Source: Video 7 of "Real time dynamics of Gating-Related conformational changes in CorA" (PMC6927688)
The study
The authors put purified wild-type CorA, a five-subunit magnesium channel from the bacterium Thermotoga maritima, into artificial lipid membranes on mica. They film single molecules in buffer at different Mg2+ concentrations to ask how Mg2+ affects the channel's structure. Mg2+ is both the ion carried and a ligand that regulates the channel.

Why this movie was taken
It is the saturating-Mg2+ recording (label: 10 mM Mg2+), part of a set in which individual molecules were assigned by eye to shape classes at different Mg2+ levels. There is one panel and no fluorescent marker: colour is surface height, brighter meaning taller, with a full colour range of 5 nm. The analysis concerns the channel's intracellular face; the caption does not state the face. Scale bar 10 nm; the caption gives a 100 nm frame, but the file may be cropped. The clock runs from 0.00 to 32.45 s. The caption gives 1.1 frames per second; the file also contains repeated frames. The very bright, tall patches are not identified.

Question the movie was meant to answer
At saturating Mg2+, what shapes do individual CorA molecules have, and do these change over time?

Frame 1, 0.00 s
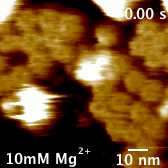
CorA is a ring of five identical subunits: ten transmembrane helices surround the Mg2+ pathway, and a large funnel-shaped domain projects into the cytoplasm. Structural work places regulatory Mg2+ between neighbouring subunits of that domain, where it helps hold the ring in a symmetric, non-conducting form. When internal Mg2+ falls, those sites empty, the subunits loosen, and the channel can admit Mg2+, a negative feedback on uptake. At 10 mM these sites should be largely occupied, so the experiment asks whether individual rings now keep a stable five-fold shape or still move between shapes.

Here the channels are mostly crowded into patches of fairly even height, in which rounded units roughly 10 nm across abut one another, a size that fits single pentamers. One similar unit sits almost alone in the gap between the upper patches. The even height is compatible with a shared conformation, but subunits are not resolved well enough to count five or judge symmetry. The low areas between patches are probably lipid or bare mica. The tall patches could be aggregated protein or other adsorbed material; the streaked edges of the one at lower left suggest it is loosely held under the tip. A single frame cannot show whether the channels are static.

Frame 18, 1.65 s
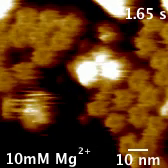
The CorA pentamers keep their rounded outline of roughly 10 nm over these 1.65 s, but the packing around them shifts. In the patch below the central tall material, individual channels now stand apart with low gaps between them, and the upper-left patch has lost its link to that material. The separation at upper left had appeared by 1.10 s, when the whole surface read higher, so a height offset alone does not explain it. Channels probably jostle sideways in the bilayer, perhaps nudged by the tip. Because all patches rise and fall together in apparent height, that flicker is not gating.

Several channels show a shallow central dip in at least one scan, as expected for a ring viewed along its pore axis. No lasting switch of shape is evident, which fits Mg2+-occupied, symmetric rings, although five-fold symmetry remains unresolved. The central tall material has gained a prominent lobe, and the lower-left one keeps fluctuating, supporting loose attachment.

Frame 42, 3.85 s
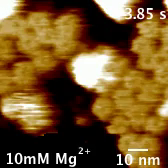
The CorA pentamers keep rearranging as whole particles, while their outlines stay rounded and near 10 nm. In the upper-left patch the large gap between channels is still open at 2.20 s, is smaller and displaced at 2.75 s, and has closed by 3.30 s; at 3.85 s narrow slits remain. The lower-right channels stay loosely packed for longer: a curved gap half surrounds one round channel at 2.20 s, channel-sized holes appear in new places at 2.75 and 3.30 s, and a nearly continuous sheet returns only at 3.85 s. Vacancies that open, move and fill within one or two scans suggest weak lateral contacts and mobility in the bilayer, though tip pushing could contribute.

The lone unit reads lower from 2.20 s and is gone at 3.85 s, when the patches read higher, so a height offset cannot explain its loss. It may have diffused into a neighbouring cluster or detached; its unsteady height makes its identity as an intact channel uncertain. The central tall material loses its right lobe by 2.20 s, leaving roughly channel-height surface there, as expected if loose material lay on top of channels.

Small central dips are clearer in some channels, but no sustained shape change stands out, consistent with Mg2+-stabilised rings. Five-fold symmetry is still unresolved.

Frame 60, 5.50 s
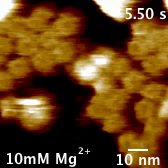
The CorA channels are again moving relative to one another without an obvious change in their own form. In the lower-right patch, a crescent-shaped gap is wide open by 5.50 s, partly isolating a rounded unit of about 10 nm. The patch edge opposite it has moved outward by a few nanometres while the lowest channels stay nearly in place, so the neighbours probably spread apart, although loss of a channel cannot be excluded. Conversely, the hole in the upper-right patch has filled. Such opening and closing fits weak contacts between freely shifting pentamers.

The central tall material narrows by 4.40 s, when the channels still read high, then resolves into two lobes. This shrinkage is therefore not just the later height drop, and suggests continued rearrangement or loss of loosely attached material.

Individual channels remain rounded, as expected with Mg2+ bridging their subunits, but small asymmetries or fast fluctuations would escape detection at this resolution.

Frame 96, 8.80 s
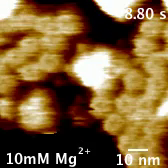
The CorA channels keep exchanging neighbours while each remains a compact unit. In the upper-left patch, a pocket opens into the lower margin by 7.70 s, exposing a rounded channel along its side, then narrows by 8.25 s and has closed by 8.80 s as channels border one another there again. The crescent gap at lower right had already closed by 6.05 s, favouring spreading neighbours over a lost channel. Diffusion through weak contacts probably drives this, perhaps with tip pushing.

A few channels, including one at the lower-right patch edge, now show a round rim with a shallow centre, as expected for a pentamer viewed along its pore. Merged, elongated outlines at upper left follow the scan direction and may reflect motion during scanning rather than altered subunits. No lasting conformational switch is evident.

The central tall material is one broad mass again by 6.05 s and stays so even when channels read low at 7.15 s, so its earlier narrowing was reversible, not lasting loss.

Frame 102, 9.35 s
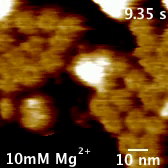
The CorA channels reshuffle again within 0.55 s, most clearly in the upper-right patch. The top of its edge advances about 4 nm into the bare gap while the part just below retreats by about 2 nm, and the low pocket between channels behind it mostly fills as another low area appears nearer the top. The whole surface reads lower now, which would shrink patches rather than extend or fill them, so the advance and the filling probably reflect channels sliding sideways, by diffusion or tip pushing. New slits in the lower-right patch are less certain, because the height drop also exaggerates gaps, although its largest hole persists.

At upper left, the elongated outlines have given way to more compact units with small gaps between them. Their quick disappearance favours motion during scanning over a lasting subunit deformation. The rim and shallow centre of the channel at the lower-right patch edge are no longer distinct, but loss of contrast could hide them; this is not evidence of gating. The channels remain compatible with Mg2+-stabilised rings, with symmetry unresolved.

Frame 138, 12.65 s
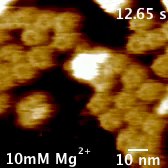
The CorA channels now show their pentamer architecture most clearly: by 12.65 s many units in all the patches have a rounded rim about 10 nm across with a shallow centre, including one flanked by two low gaps at upper left. This fits rings seen down the pore axis and held compact by Mg2+ between subunits. The dip is probably the mouth of the protein ring, not a readout of an open gate, and five subunits still cannot be counted. Sharper rims probably reflect better imaging or less motion, not a switch of state.

Whole channels keep moving. At upper right, the patch edge is reshaped from scan to scan: a bay deepens by 11.55 s, channel-height material bridges it at 12.10 s, and at 12.65 s a low gap separates a pair of rings from the channels below. The hole beside the central tall material persists throughout, so mobility is uneven; that material may hinder its neighbours. Diffusion or tip pushing could drive the rest.

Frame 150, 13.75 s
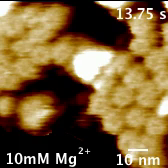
The CorA channels go through a quick loosening and repacking, moving as whole pentamers. At 13.20 s a rounded channel with a clear central dip protrudes from the lower-right patch while a deep hole opens farther inside it; by 13.75 s the hole has closed and the channels are tightly packed again. At upper left, a channel stands partly apart at 13.20 s, and by 13.75 s channel-sized material joins the patch to the central tall material. It is probably the same channel, shifted several nanometres, though scans this far apart cannot prove it. The patch's edge facing the bare gap retreats even as the surface reads higher, so this is real movement, by diffusion or tip pushing.

The rims and dips, sharp in several channels at 13.20 s, fade by 13.75 s as all patches read taller together, which argues for an imaging offset rather than collective gating. The rounded units remain compatible with Mg2+-held rings, with subunits still unresolved. The hole beside the central tall material is now only a small, shallow dip, so that region is less fixed than I suggested.

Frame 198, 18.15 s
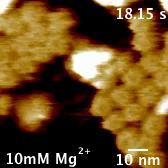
The CorA channels at upper left repeatedly make and break contact with the central tall material, so this attachment is weak and reversible. The channel-sized bridge is gone by 14.30 s, when one rounded unit juts into the bare gap with a slit behind it. By 14.85 s the patch has closed up, by 15.95 s the bridge is back, and it persists at 17.05 s. By 17.60 s a dark cleft parts the patch from the tall material, and at 18.15 s only a thin, lower link spans part of it. Whole pentamers probably diffuse or are pushed by the tip.

In the lower-right patch, several interior channels occupy nearly the same places at 13.75 and 18.15 s, so neighbours there probably cage one another more than at the freer upper-left edge. The hole beside the tall material looks deep again, although the lower surface reading exaggerates gaps. Rounded outlines about 10 nm across, some with shallow centres, recur throughout, still compatible with Mg2+-held rings; no lasting shape switch is seen, and subunits remain unresolved.

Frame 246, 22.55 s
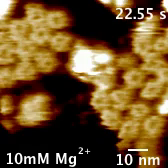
The CorA channels stand out at 22.55 s as many separate rings in every patch, each with a rim around a small central dip, giving the strongest evidence so far that the units are single pentamers seen down the pore axis. The change comes in a single step: at 22.00 s the rims are still blurred, and by 22.55 s the dip of the ring beside the persistent hole has deepened from about 14% to 37% of its rim height, while dips sharpen in all patches and the central tall material resolves into a large and a small lobe. A sharper tip or changed contact with the sample is therefore likelier than synchronous gating. Most rings look round, as expected with Mg2+ bridging the subunits. One near the right edge looks skewed, but motion during scanning could cause that, and five subunits cannot be counted reliably in this one scan.

Whole channels keep shifting meanwhile. At upper right, a slit between channels is open at 19.80 and 20.35 s and has largely closed by 20.90 s. At upper left, the patch reshapes repeatedly beside the tall material. By contrast, the ring next to the persistent hole occupies nearly the same place at 18.15 and 22.55 s, supporting local caging by neighbours.

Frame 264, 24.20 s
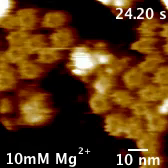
The CorA channels loosen, shift and repack as whole pentamers, and one at the top of the upper-left patch gives a useful test of shape. It stands apart as a clear ring with a central dip at 23.10 s, nearly the same site holds a slanted, elongated outline at 23.65 s, and a compact rounded unit is back at 24.20 s, about 5 nm from the first. The slanted outline is nearly 20 nm long, too long for one pentamer, yet it spans only about 11 nm across the scan lines, one ring's height, with its centre displaced by 7 to 8 nm from the first lines to the last. A ring sliding while the tip scans across it would look sheared in just this way. A brief deformation or a merged neighbour cannot be excluded, but no altered shape persists, as expected with Mg2+ bridging the subunits.

In the lower-right patch, a curved gap sets off the lowest channels at 23.10 s and has closed by 23.65 s. By 24.20 s a notch isolates a rounded edge channel with a dip. The wider gaps at upper left are partly exaggerated by the lower surface reading. The hole beside the central tall material nevertheless becomes shallower, while the ring bordering it stays nearly in place, supporting local caging.

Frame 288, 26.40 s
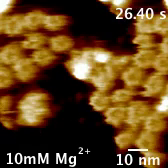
The CorA pentamers pass open space between them as they rearrange, most clearly in the lower-right patch. The channels there are packed tightly at 24.75 s, then part around an interior hole nearly a channel wide by 25.30 s. The ring beside it keeps a round outline and a central dip at 25.85 s. By 26.40 s channel-height material fills the hole, while a unit at the lower edge has moved out about 4 nm, leaving a new gap behind it. Neighbours probably slid into the vacancy by diffusion or tip pushing. The edge unit looks flattened at 25.85 s and rounder at 26.40 s, again favouring motion during scanning over lasting deformation.

At upper left, a cleft now separates a row of three channels from the rest, even though the surface reads higher. The larger lobe of the central tall material covers, by 24.75 s, less than half its area at 23.65 s although the surface reads about equally high, so height was really lost there; by 26.40 s a ring-like unit lies beside the two lobes. This supports loose material lying over or among channels. No lasting shape switch is seen, as expected for Mg2+-held rings.

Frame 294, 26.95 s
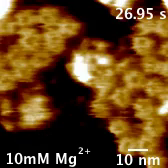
The CorA channels in the lower-right patch spread apart as whole pentamers within 0.55 s, while those at upper left close ranks. Along the lower-right margin, rounded units apparently shift outward by several nanometres, more than the 1 to 2 nm by which the ring beside the persistent hole and the fixed bright spot at the patch's far side appear displaced, leaving a low interior space about a channel wide. One margin unit keeps a round rim and central dip after this move. Another is streaked and cut off abruptly along one scan line, so it probably moved while the tip crossed it, rather than changing subunit shape. Fainter streaks in the low space could be a rapidly moving channel; loss of one cannot be excluded.

At upper left, the cleft setting off three channels has largely closed, leaving a compact sheet with small dips. The hole beside the central tall material is now shallow, while a low, channel-height extension appears on that material's other side. Weak contacts and diffusion or tip pushing explain these moves. The isolated ring at upper right remains round, and the ring beside the hole has a rim more five-lobed than four- or six-lobed, compatible with a symmetric pentamer bridged by Mg2+.

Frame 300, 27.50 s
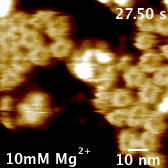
The CorA channels repack within 0.55 s, and the lower-right patch closes the interior space it had just opened. Channel-height units now fill it, and a ring with a clear central dip stands just above. The streaked space was therefore more likely crossed by a moving channel, or closed by sliding neighbours, than left by a lost one.

At upper left, the low pocket within the patch fills while the edge facing the bare gap retreats about 5 nm. This retreat occurs although the surface reads higher, so it is real movement, by diffusion or tip pushing. A ring now sits at the corner next to the central tall material, with a gap separating it from some neighbours. Its dip looks slightly slanted, but its rim is closed, as expected with Mg2+ bridging the subunits; its lobes cannot be counted.

The hole beside the tall material is deep again while the ring bordering it barely moves, supporting local caging. Clearer dips in several channels probably reflect slower motion or better imaging, not gating.

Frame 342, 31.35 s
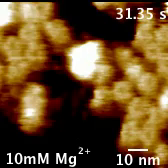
The CorA channels first loosen and repack as whole pentamers, then are rearranged more widely in a single step between 30.80 and 31.35 s. In the lower-right patch, the space closed at 27.50 s reopens as a hole ringed by channels at 28.05 s, shrinks by 28.60 s, and gives way by 30.25 s to well-separated round rings with clear central dips. The ring beside the persistent hole now shows its pentamer symmetry: at 28.05, 29.70 and 30.25 s, and in the average of the scans from 28.05 to 30.80 s, its rim carries five lobes. A five-lobed rim is what Mg2+-bridged, symmetric subunits should give, and its persistence at one site argues against a lasting asymmetric state there.

By 31.35 s the dips are faint or lost in every patch, the central tall material reads as one compact mass, and the tall bodies appear about 3 nm displaced together. Such simultaneous change points to a tip or scan disturbance, with a blunter tip or poorer tracking afterwards, not gating. Blunting should broaden units and fill gaps, yet a bay has opened where channels lined the lower-right patch's margin, and the upper-left patch has pulled back from the tall material. Channels probably moved or were displaced, perhaps by the same disturbance that changed the outline of the loose material at lower left. With rims this poorly resolved, the scan is weak evidence on channel shape.

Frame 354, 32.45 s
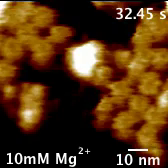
The CorA channels refill the bay left in the lower-right patch, so that displacement was reversible. At 31.90 s streaked, channel-height material spreads into it, as expected for pentamers moving while the tip crosses them. By 32.45 s more compact units line an outer arc there, and a curved gap and an interior hole separate them from their neighbours. The lower surface reading exaggerates these gaps but cannot explain the outward spread, which probably reflects diffusion or tip pushing. The site of the ring next to the hole beside the central tall material stays occupied, but no ring can be recognised there, so these scans neither support nor weaken local caging.

The blurring at 31.35 s lasts to the end: a few shallow dips can be made out at 31.90 s, but rims stay poorly resolved and the central tall material remains one compact mass, as expected of a tip that stayed blunt. Many outlines remain rounded and near 10 nm. Over the recording, whole channels move but no lasting shape switch is evident, consistent with Mg2+-bridged pentamers. Five lobes were resolved in the ring beside the hole during the sharp scans before 31 s; for most channels the symmetry was not resolved, so small or fast subunit motions remain possible.

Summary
CorA is a pentamer that carries Mg2+ and is regulated by it. In structural work, Mg2+ between neighbouring cytoplasmic domains accompanies a symmetric, non-conducting ring; without it the ring breaks symmetry and the pore can widen, a feedback on uptake. Scattering and NMR work adds that symmetric and asymmetric non-conducting forms may interchange with or without bound Mg2+, with conducting forms favoured when it is absent [PMC8865849]. At 10 mM the sites should be largely occupied.

Here rounded units, about 9 nm across with 10 to 11 nm between neighbours where rings are sharp, fill loose patches and are probably single pentamers. They shift as whole particles: packing opened and closed at lower right between 1.65 and 6.05 s, and contact with the central tall material was made and broken at upper left from 13.75 to 18.15 s. Rings with central dips were clearest from 22.55 to 30.80 s, starting and ending in single steps in all patches together, as a tip change would give. An interior space opened at 26.95 s and closed by 27.50 s; a bay seen at 31.35 s was refilled by 32.45 s. Diffusion or tip pushing could drive these moves. Reference material also drifted a few nanometres, and the clock and caption rates disagree, so speeds are uncertain.

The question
The movie largely answers for the channels it resolves. Most are compact, roughly round rings with a shallow centre and similar height. One ring, beside the hole next to the central tall material, shows a five-lobed rim in most scans from 22.55 to 30.80 s, with its lobes in nearly the same orientation throughout, as expected for a stable, Mg2+-bridged pentamer. Other sharp rings favour five lobes over four or six more weakly, and gaps between neighbours could add to the pattern. I saw no lasting switch to another shape. Slanted or flattened outlines at 23.65 and 25.85 s were followed by rounder units; the first was one ring high but sheared sideways by 7 to 8 nm, as a ring sliding under the tip would be. Simultaneous loss of dips (31.35 s) points to imaging, not gating. Small or fast changes could be missed. This movie has no low-Mg2+ phase, but in the same study's Mg2+-free recording channel heights vary about twice as much within a scan, with tall, lopsided molecules beside low rings. That contrast fits Mg2+ causing the uniformity, although separate preparations and scans are being compared.

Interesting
1. Channels make and break contact but mostly remain in patches (1.65–6.05 s, 26.95–27.50 s). Weak protein or lipid-mediated attraction could cause this, or simply crowding. I am fairly sure of the rearrangement, unsure of its cause. Varying tip force, lipid and channel density would test it.

2. Mobility is uneven: the ring beside the hole was found within a few nanometres of one place in most scans up to 30.80 s, and did not visibly rotate in the sharp ones, while patch margins reshaped. Caging by neighbours or anchoring to the tall material or support could explain it. I am fairly sure of the observation, unsure of the cause; drift-corrected tracking of position and rotation of many channels at different densities would separate these.

3. The central tall material changes form: it shrank and recovered between 4.40 and 6.05 s, and its larger lobe lost more than half its area between 23.65 and 24.75 s, with ring-like surface beside it by 26.40 s. Its lobes sharpened at 22.55 s and merged at 31.35 s together with the channel dips, so that part is probably imaging. It could be loosely bound protein, perhaps channels in another orientation or a second layer, but its identity is a guess. Imaging protein-free membranes, taller height ranges and antibody or tag labelling would test it.

